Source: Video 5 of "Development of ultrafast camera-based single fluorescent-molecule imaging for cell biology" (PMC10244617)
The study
The authors build a very fast intensified CMOS camera to image single fluorescent molecules, and use it to follow lipids and membrane proteins in the plasma membrane of living human epithelial T24 cells at 37°C.

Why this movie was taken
It follows transferrin receptor (TfR), fused to Halo-tag and labelled with the dye TMR, in the basal plasma membrane, the side facing the coverslip. Left panels: larger view-fields, with mGFP-paxillin marking focal adhesion regions (green) and single TfR molecules (magenta); scale bar 2 µm. Right panels: enlargements of the yellow squares, apparently showing the fluorescent spots in grey, with one molecule's trajectory overlaid in colours that change between segments assigned by the authors' analysis software; scale bar 500 nm. Top row: a molecule outside the focal adhesion regions; bottom row: one inside. Recorded at 6 kHz (every 0.167 ms) for 1,500 frames, 250 ms in total, replayed 50× slower. The movie opens with a title card labelling the panels; no clock is printed.

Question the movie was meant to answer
How do single TfR molecules move in the basal membrane, outside and inside a focal adhesion region?

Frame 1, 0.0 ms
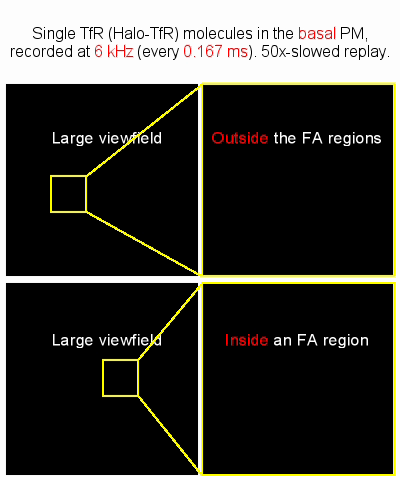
The transferrin receptor (TfR) is a dimeric transmembrane protein that binds iron-loaded transferrin and carries it into the cell through clathrin-coated pits. To reach a pit it must diffuse through a crowded plasma membrane. Other work suggests that the actin membrane skeleton beneath the bilayer, with the transmembrane proteins anchored to it, divides the membrane into compartments. A receptor whose cytoplasmic tail meets this mesh would move freely within one compartment, then occasionally hop to the next when a gap opens, a pattern called hop diffusion.

Focal adhesions add a further obstacle in the basal membrane. There, integrins grip the substrate and connect through talin, vinculin, paxillin and other proteins to actin bundles. TfR is not an adhesion protein, so it serves as a probe of whether this assembly excludes passing proteins, slows them, or leaves fluid membrane between its protein clusters. Sampling every 0.167 ms should catch short confinements that video-rate imaging would average into slow, simple diffusion.

The state of the membrane cannot be read yet: this frame is a title card, with neither paxillin signal nor TfR spots showing. It only sets up the comparison between one receptor outside the adhesions and one inside.

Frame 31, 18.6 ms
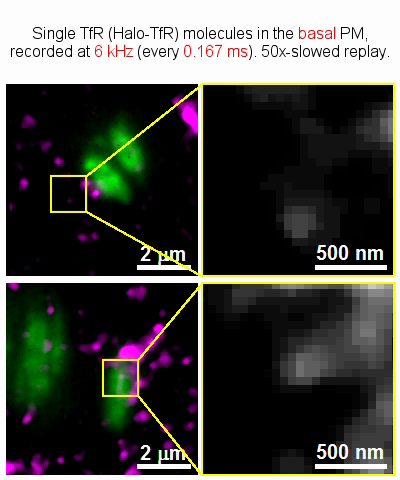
The basal membrane now shows its two components: adhesion plaques, where paxillin collects in elongated patches a few micrometres long, and TfR scattered through the membrane around them. Some TfR signal also overlaps the paxillin patches, suggesting that adhesions do not simply exclude this receptor, though overlap at this resolution cannot show whether it got in between the protein clusters or sits at the edge.

The enlargements each contain a TfR spot, one in membrane roughly 1 µm from an adhesion and one well within a paxillin region, about 0.4 µm or more from its outline, with other TfR signal close by. Each spot's width is set by diffraction, so the receptor's position within it can be known far more finely than the spot looks. Much brighter, larger TfR patches near both adhesions probably hold many receptors, perhaps in clathrin structures or endosomes near the membrane.

No trajectory is drawn yet, so neither confinement nor hopping can be judged. The 250 ms of recording starts only here, because the title card used up the earlier label times; each displayed step therefore spans four recordings (0.67 ms), and true intervals are about 8% longer than label differences.

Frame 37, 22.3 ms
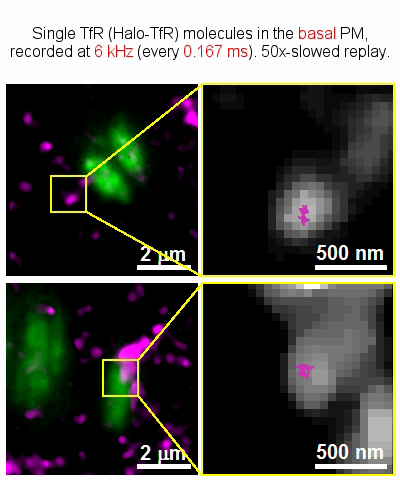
Both receptors are wandering within small patches of membrane, and neither makes a visible long jump during these 3.7 ms. The receptor outside the adhesion has covered a patch roughly 140 by 75 nm, and the one within the paxillin region about 120 by 100 nm. Both tracks fold back over themselves while spreading slightly, and each remains a single segment, so the authors' analysis assigns no hop here.

This fits a receptor rebounding within one membrane-skeleton compartment; other work puts these at about 100 nm across in T24 cells. Yet a slowly diffusing, unconfined TfR could cover a similar area in so short a time, and localization error adds to the spread. Brief binding is also possible.

The similar patch sizes hint that TfR inside the adhesion is not simply frozen among its proteins, but one short track each cannot establish this. Spot brightness varies between frames, probably largely because few photons arrive per exposure, so it does not report clustering.

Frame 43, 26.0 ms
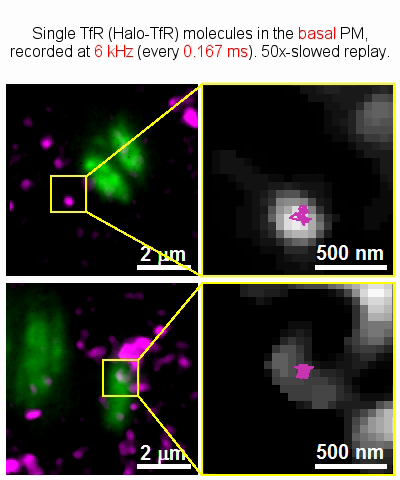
The receptor in the adhesion region keeps retracing the same patch of membrane. Its track has filled in almost solidly while its outer limits have barely grown, to about 130 by 110 nm, although it has been followed for roughly twice as long. Free diffusion would usually have spread further, so this favours confinement somewhat more than the last interval did. A membrane-skeleton compartment could hold it this way, but so could transient binding, because localization error alone can smear a nearly immobile molecule over much of this area.

The receptor outside the adhesion also adds little at first, then in the last 0.6 ms makes an excursion of about 60–70 nm to one side, away from the plaque, widening its patch to roughly 160 by 150 nm. The analysis keeps this in the same segment, so it does not count as a hop. It may have reached an unexplored part of its compartment, or one or two poor localizations may exaggerate the step.

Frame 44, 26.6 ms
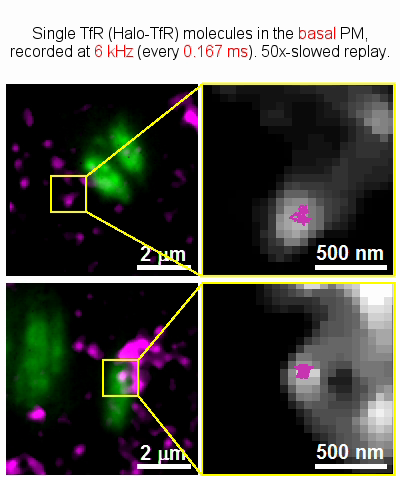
Both receptors stay within the patches of membrane they had already explored. In these 0.6 ms, about four recordings, neither track's outer limits grow measurably. The receptor outside the adhesion does not continue its sideways excursion: its new steps fall inside the existing outline and fill some of its gaps. That fits a molecule turning back within one compartment, or a poorly localized outlying point. The receptor in the paxillin region adds only minor overlap to its already solid track.

The interval is too short to test confinement by itself. If TfR diffuses at about 1 µm²/s within a compartment, it would typically move only about 50 nm in this time, less than the width of either patch.

The spot in the adhesion brightens, and diffuse TfR signal now joins it to its bright neighbours. With so few photons per exposure, this is probably fluctuation plus overlapping light from nearby receptors, and does not show TfR clustering.

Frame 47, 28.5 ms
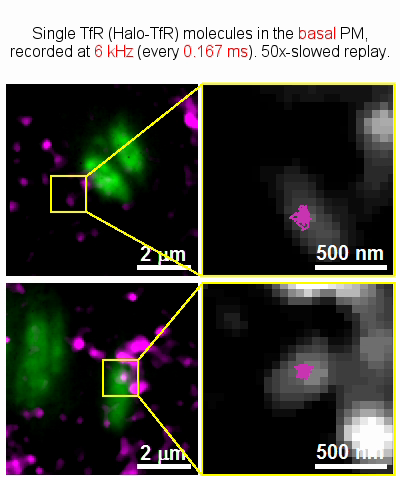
The receptor outside the adhesion enlarges its patch of membrane, while the one in the paxillin region stays within its old limits. Between about 27.2 and 27.8 ms the outside receptor's track pushes 30–40 nm beyond one edge, roughly away from the plaque. Its patch is now about 155 by 190 nm, and it grows little afterwards. The analysis still assigns one segment, so this is probably exploration of the same compartment rather than a hop. Its spot is faint by then, however, and poorer localization could account for part of the growth.

The receptor in the adhesion adds almost nothing beyond about 135 by 110 nm in these 2 ms. At 1 µm²/s, a freely diffusing molecule would typically travel about 90 nm in that time, and about 200 nm in the 10 ms since its tracking began. Its failure to spread therefore argues against free diffusion at that rate, but not against much slower diffusion or transient binding. Only a step into neighbouring membrane would favour a compartment over a fixed binding site.

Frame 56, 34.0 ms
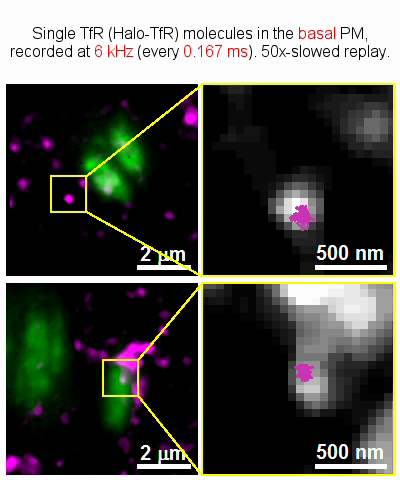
Both receptors stay confined for another 6 ms, mostly revisiting membrane they had already sampled. The outside receptor fills most of the gaps in its patch and gains 20–30 nm on one side, reaching roughly 180 by 190 nm. The one in the paxillin region stays within its old limits until about 32 ms, then extends one edge by about 15–20 nm, to roughly 140 by 130 nm. Both tracks remain single segments, so no hop is assigned, and gains this small could come from localization error.

At 1 µm²/s, free diffusion would typically carry a receptor about 150 nm during this interval alone. The outside patch is still growing, but far more slowly than that, which strengthens the case that it too is confined, probably by the membrane skeleton. In the same group's work on T24 basal membrane, TfR stays in one compartment for about 24 ms outside adhesions and 36 ms inside [PMC10244807], so the absence of a hop is unsurprising. Inside the adhesion, caging and binding remain unresolved.

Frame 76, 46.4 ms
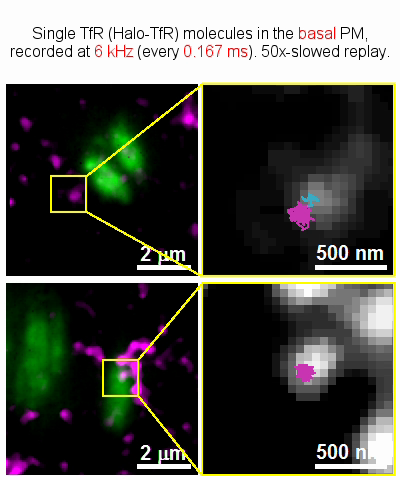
The receptor outside the adhesion has probably hopped, passing from the patch that held it for the first 28 ms of the recording into adjoining membrane. Until about 43.8 ms it stays in the old patch, now about 190 by 215 nm. At 44.4 ms the analysis opens a new segment at the edge nearer the plaque, and by 46.4 ms this covers about 125 by 100 nm, centred roughly 130 nm from the old patch. The spot shifts the same way, which supports real movement.

Confinement, a short move and renewed local wandering are what a brief gap in a membrane-skeleton fence would produce, although the new segment is only about 2–3 ms old. Release from a loose tether followed by recapture is less likely but possible.

The receptor in the paxillin region makes no such move, staying within about 150 by 135 nm. Its spot dims around 40–42 ms amid overlapping light from neighbours, so its positions are less certain there, and binding remains possible.

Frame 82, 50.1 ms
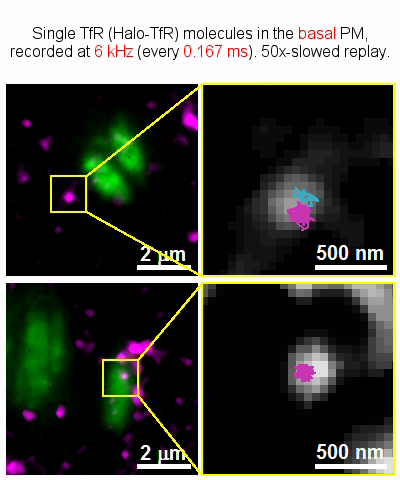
The receptor outside the adhesion is exploring the membrane it entered after the probable hop, and it has not gone back. By 47.6 ms its new segment has spread 50–60 nm, mainly away from the plaque, reaching about 175 by 140 nm. It then mostly crosses ground already covered. The new patch lies against the first and so far covers little more than half its area, while the old segment gains nothing. Two adjoining areas, each explored in turn, fit neighbouring membrane-skeleton compartments better than a single outlying localization. Recapture by a loose tether is still possible, and the second confinement has lasted only about 6 ms.

The receptor in the paxillin region stays within about 150 by 135 nm. Its spot almost vanishes at 48.3 ms, then returns at nearly the same place, so dye fluctuation or low photon counts are likelier than departure. Positions around that moment are unreliable, and caging cannot yet be told from binding.

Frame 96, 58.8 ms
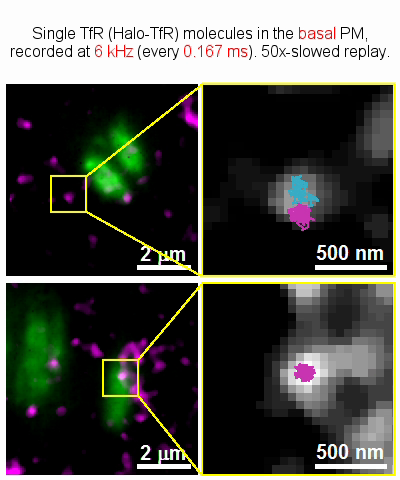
The receptor outside the adhesion is still exploring the membrane it hopped into, and that area is larger than it looked at 50.1 ms. Between about 51 and 54.5 ms its track pushes roughly 80 nm farther from the old patch, and the spot shifts the same way at 54.5 ms, supporting real movement. It then mostly fills in ground, leaving a patch of about 210 by 225 nm, close to the size of the first. The analysis keeps one segment. The edge facing the old patch barely moves and the old segment gains nothing, as expected if a membrane-skeleton fence has closed behind the receptor. Slow diffusion that happens not to return remains possible.

The receptor in the paxillin region stays within about 150 by 130 nm, now some 43 ms into the recording. Its spot fades into neighbouring signal at 51.4 and 54.5 ms but reappears in place, so those positions are uncertain. Long-lasting caging and binding remain equally open.

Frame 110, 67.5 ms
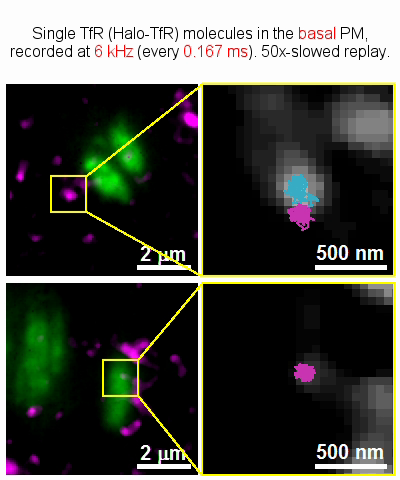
The receptor outside the adhesion remains held in the membrane it entered after its hop, now for about 25 ms, nearly as long as the 28 ms in the first patch. Its newest steps mostly fill in the part farther from the old patch and add about 30 nm on the side away from the plaque, making the segment roughly 240 by 235 nm. The old segment gains nothing and no new one opens. Two successive confinements of broadly similar size and length strengthen the membrane-skeleton reading and make slow, unconfined diffusion less likely.

The receptor in the paxillin region still stays within about 150 by 130 nm, some 53 ms into the recording. Dwell times vary randomly, so a stay this long can still be caging, and binding remains possible. The brightest nearby signal lies 100 nm or more to one side at 61.9 and 66.2 ms without the track extending there, so it probably includes a neighbouring TfR. At 67.5 ms the spot is barely visible, leaving the newest positions uncertain.

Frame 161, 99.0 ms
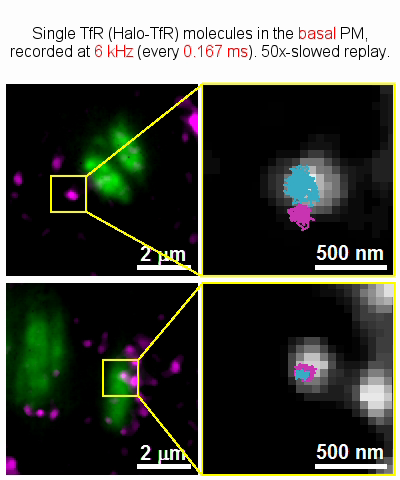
Inside the adhesion region, the receptor has changed its local motion, but it has not clearly moved into new membrane. After about 81 ms in its first segment, the analysis opens another near 94 ms, at the side of the old patch. By 99.0 ms it covers about 100 by 70–90 nm and lies almost entirely within the roughly 155 by 130 nm already explored. This could be a short hop between small compartments blurred together by localization error, or a switch to tighter binding or trapping. The spot's brightest part lies about 100 nm from the new segment, so it does not help to locate the receptor.

The receptor outside stays in the membrane it hopped into. Near 82.9 ms its track pushes about 60 nm farther from the old patch, with the spot shifting the same way, then fills in to about 250 by 300 nm. This confinement has now lasted about 59 ms, so it is no longer similar in length to the first, as random escape would allow.

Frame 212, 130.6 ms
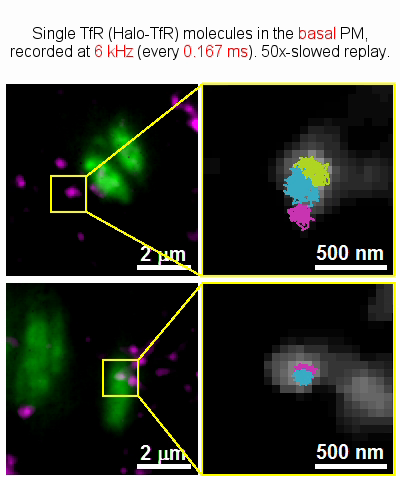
The receptor outside the adhesion has probably hopped again, into membrane on the plaque-facing side of the area that held it for about 68 ms. A third segment opens near 107.4 ms and spreads to about 260 by 215 nm, centred roughly 130 nm from the second, with partial overlap. Its spot is faint during the transition, but later its brightest part shifts in the same direction, supporting real movement. Three successive areas roughly 190–280 nm across, held for different times, fit random escape through membrane-skeleton fences, though the overlap means this boundary is poorly resolved.

In the adhesion, the receptor's second segment has grown to about 140 by 120 nm, nearly as large as the first, which weakens my earlier suggestion of tighter binding. It now reaches about 30 nm beyond the old edge, and its centre lies about 35 nm away. A short hop between small compartments is plausible; a slowly shifting or rebinding receptor is not excluded. The spot nearly vanishes at 109.5 ms, so positions then are uncertain.

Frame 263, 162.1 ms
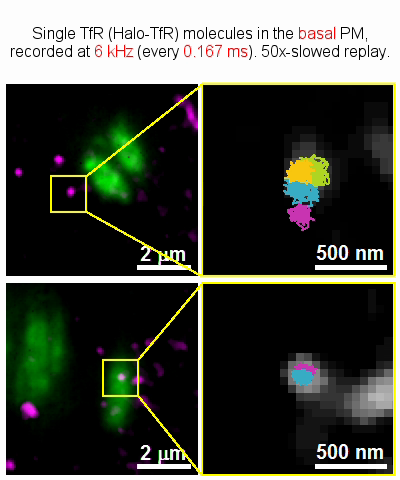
The receptor outside the adhesion has probably moved again, but almost entirely over membrane it had already visited. A fourth segment opens near 134.6 ms, ending about 29 ms in the third. It spreads to about 190 by 175 nm, centred some 90–100 nm from the third segment on the side away from the plaque, and covers parts of both the second and third. The spot nearly vanishes soon after the switch and later tends toward that side, which is only weak support. A hop across a membrane-skeleton fence is plausible, but the overlap could also mean a partial return, a shifting fence or one compartment split by the analysis.

The receptor in the adhesion stays within about 155 by 120 nm, and this second confinement has now lasted roughly 73 ms, close to the 81 ms of the first. The spot lies over the track at 157.2 and 162.1 ms, supporting its position. Two long stays in small areas would suit tighter compartments within the adhesion; in a larger sample, TfR there showed 74 nm compartments with a dwell lifetime of 36 ms, against 109 nm and 24 ms outside [PMC10244807]. Rebinding at neighbouring sites remains possible for this molecule.

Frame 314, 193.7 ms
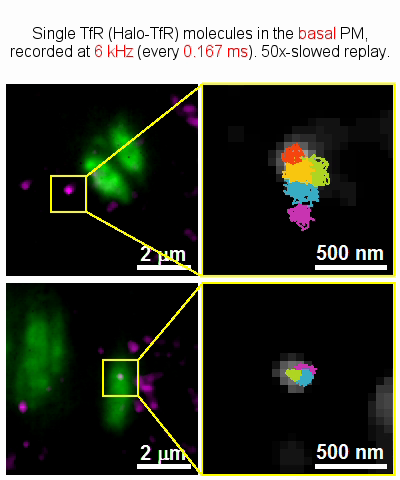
Both receptors have now probably hopped into adjoining membrane within a few milliseconds of each other, which is likely coincidence. Outside the adhesion, the receptor's fourth stay ends after roughly 51 ms, near 181.5 ms. Its fifth segment has spread to about 165 by 155 nm, centred some 115 nm from the fourth, with about 70% of it on ground not visited before. The spot lies over it at 193.7 ms. This is a clearer case for crossing a membrane-skeleton fence than the fourth segment was.

The receptor in the adhesion leaves its second patch after about 91 ms, as a third segment opens just before 178.2 ms. This covers about 115 by 100 nm, centred roughly 65 nm away and reaching 30–45 nm beyond the old edge, although about two-thirds of it still overlaps earlier ground. The spot shifts the same way, though it nearly vanishes at 188.1 ms. One fixed binding site now looks unlikely. Shorter, rarer steps would suit smaller compartments within the adhesion, but successive binding at neighbouring sites remains possible.

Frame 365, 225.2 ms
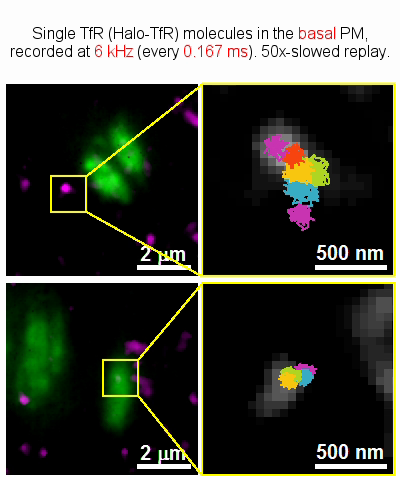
Both receptors have probably hopped again. Outside the adhesion, the receptor's fifth stay ends after roughly 29 ms, when a sixth segment opens near 208.6 ms. It fills out to about 180 by 190 nm, almost all on new ground, centred some 130 nm from the fifth on the side away from the plaque. The spot lies over it at 214.7 and 225.2 ms, supporting passage through another membrane-skeleton fence.

The receptor in the adhesion leaves its third patch after about 41 ms, its shortest stay so far. A fourth segment, about 140 by 120 nm, opens near 216 ms, but overlaps heavily with the third, so this boundary is less certain. The spot is faint at first, then stretches the same way.

Over about 220 ms of recording, the outside receptor has travelled roughly 500 nm net, against about 130 nm inside. Smaller compartments or repeated binding could both slow passage through the adhesion, and one molecule from each region cannot decide.

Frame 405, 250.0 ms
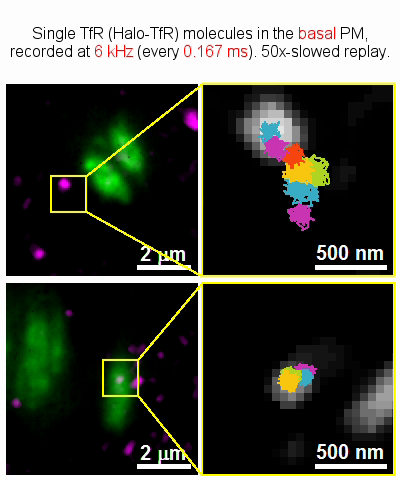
The receptor outside the adhesion has probably hopped once more, while the one in the paxillin region has stayed in its fourth patch. The outside receptor's sixth stay ends after roughly 30 ms, when a seventh segment opens near 236.4 ms. It fills to about 150 by 150 nm on mostly new ground, centred some 120 nm farther along its path, and the spot covers it at 250.0 ms. In the adhesion, the fourth patch grows only to about 155 by 150–180 nm, and the spot stays over or beside it.

Over the whole 250 ms recording, the outside receptor completes six stays averaging about 39 ms and travels roughly 630 nm net. The inside one completes three averaging about 71 ms and travels about 130 nm. TfR thus moves through adhesion membrane, but slowly, probably through smaller compartments with rarer, shorter hops. Successive binding there remains possible. The long-range diffusion coefficients reported for TfR, 0.12 µm²/s outside adhesions and 0.020 µm²/s inside [PMC10244807], would typically give about 350 and 140 nm in 250 ms. The inside receptor is therefore typical, while the outside path is straighter and longer than usual, perhaps by chance or because of the local fence layout.

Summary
TfR must diffuse through the basal membrane to reach clathrin-coated pits. In other work, an actin membrane skeleton with anchored proteins divides that membrane into compartments, so receptors wander locally and occasionally hop. Both receptors here alternated confinement with short moves.

The receptor about 1 µm from an adhesion stayed in its first patch until 44 ms on the frame labels. It then entered new segments near 107, 135, 181, 209 and 236 ms, after the second opened at 44 ms. Allowing for the title card, its six completed stays lasted about 28, 68, 29, 51, 29 and 30 ms, averaging 39 ms, in patches mostly 150–300 nm wide, and it travelled about 630 nm net. The hop near 135 ms is doubtful because three-quarters or more of the new patch was earlier ground.

The receptor in the paxillin region held its first patch until about 94 ms, then changed segments near 178 and 216 ms. Its stays lasted about 81, 91 and 41 ms, averaging 71 ms, in patches about 120–180 nm wide, and its net travel was about 130 nm. Fences explain the outside track best; inside, fences and successive binding both remain possible.

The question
Partly answered. Outside the adhesion, TfR showed confined wandering with repeated probable hops into adjoining membrane. The frames at 50.1, 130.6 and 250.0 ms show successive patches, largely separate except for the fourth. The unmarked spot in the larger view, averaged over each segment, moves about 600 nm along the same path, so the shift does not depend on the drawn track. Inside, TfR also moved, but over overlapping patches with fewer, shorter steps (130.6 and 250.0 ms), so it was neither frozen nor bound at one fixed site. This fits an adhesion containing fluid membrane with smaller compartments.

The movie does not show the fences, the segments come from the authors' analysis, and one receptor per region cannot establish a general difference. In the same group's larger sample (57 TfR molecules outside, 54 inside), the median compartment was 109 nm outside and 74 nm inside, with dwell lifetimes of 24 and 36 ms [PMC10244807]. Both molecules here differ in the same direction but stayed longer than those averages. The full widths of the patches exceed these compartment sizes, at least partly because localization error spreads hundreds of points. Overlap with paxillin also does not prove that the receptor lay between adhesion proteins.

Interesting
1. The outside receptor's path is unusually straight, covering 630 nm in six steps and running alongside the plaque rather than toward it. Random hops of these lengths would typically give about 340 nm. Aligned actin beside the plaque might channel it, but chance or selection of this molecule is equally plausible (low confidence). Compare hop directions with actin orientation across many tracks.

2. Inside the adhesion, centres shift by only about 40–75 nm, and each new patch overlaps earlier ground by half or more. Compartments may be smaller than the tracks suggest, or a loose anchorage may shift (moderate confidence in the overlap, low in its cause). Measure localization error on immobilized TfR, then test tail-deleted TfR and map the hops against super-resolved paxillin islands. Actin drugs are a poor test here, since effective doses made the cells round up [PMC10244807].

3. The bright TfR accumulation beside the lower adhesion loses about 85% of its signal over the recording, most of it in the first half. TfR signal across that field also falls by more than three-quarters while paxillin does not, so TMR photobleaching is likeliest; 250 ms is short for endocytosis. Its position could still reflect clathrin structures or endosomes near adhesions (low confidence). Co-image clathrin and an endosome marker, and vary the laser power.

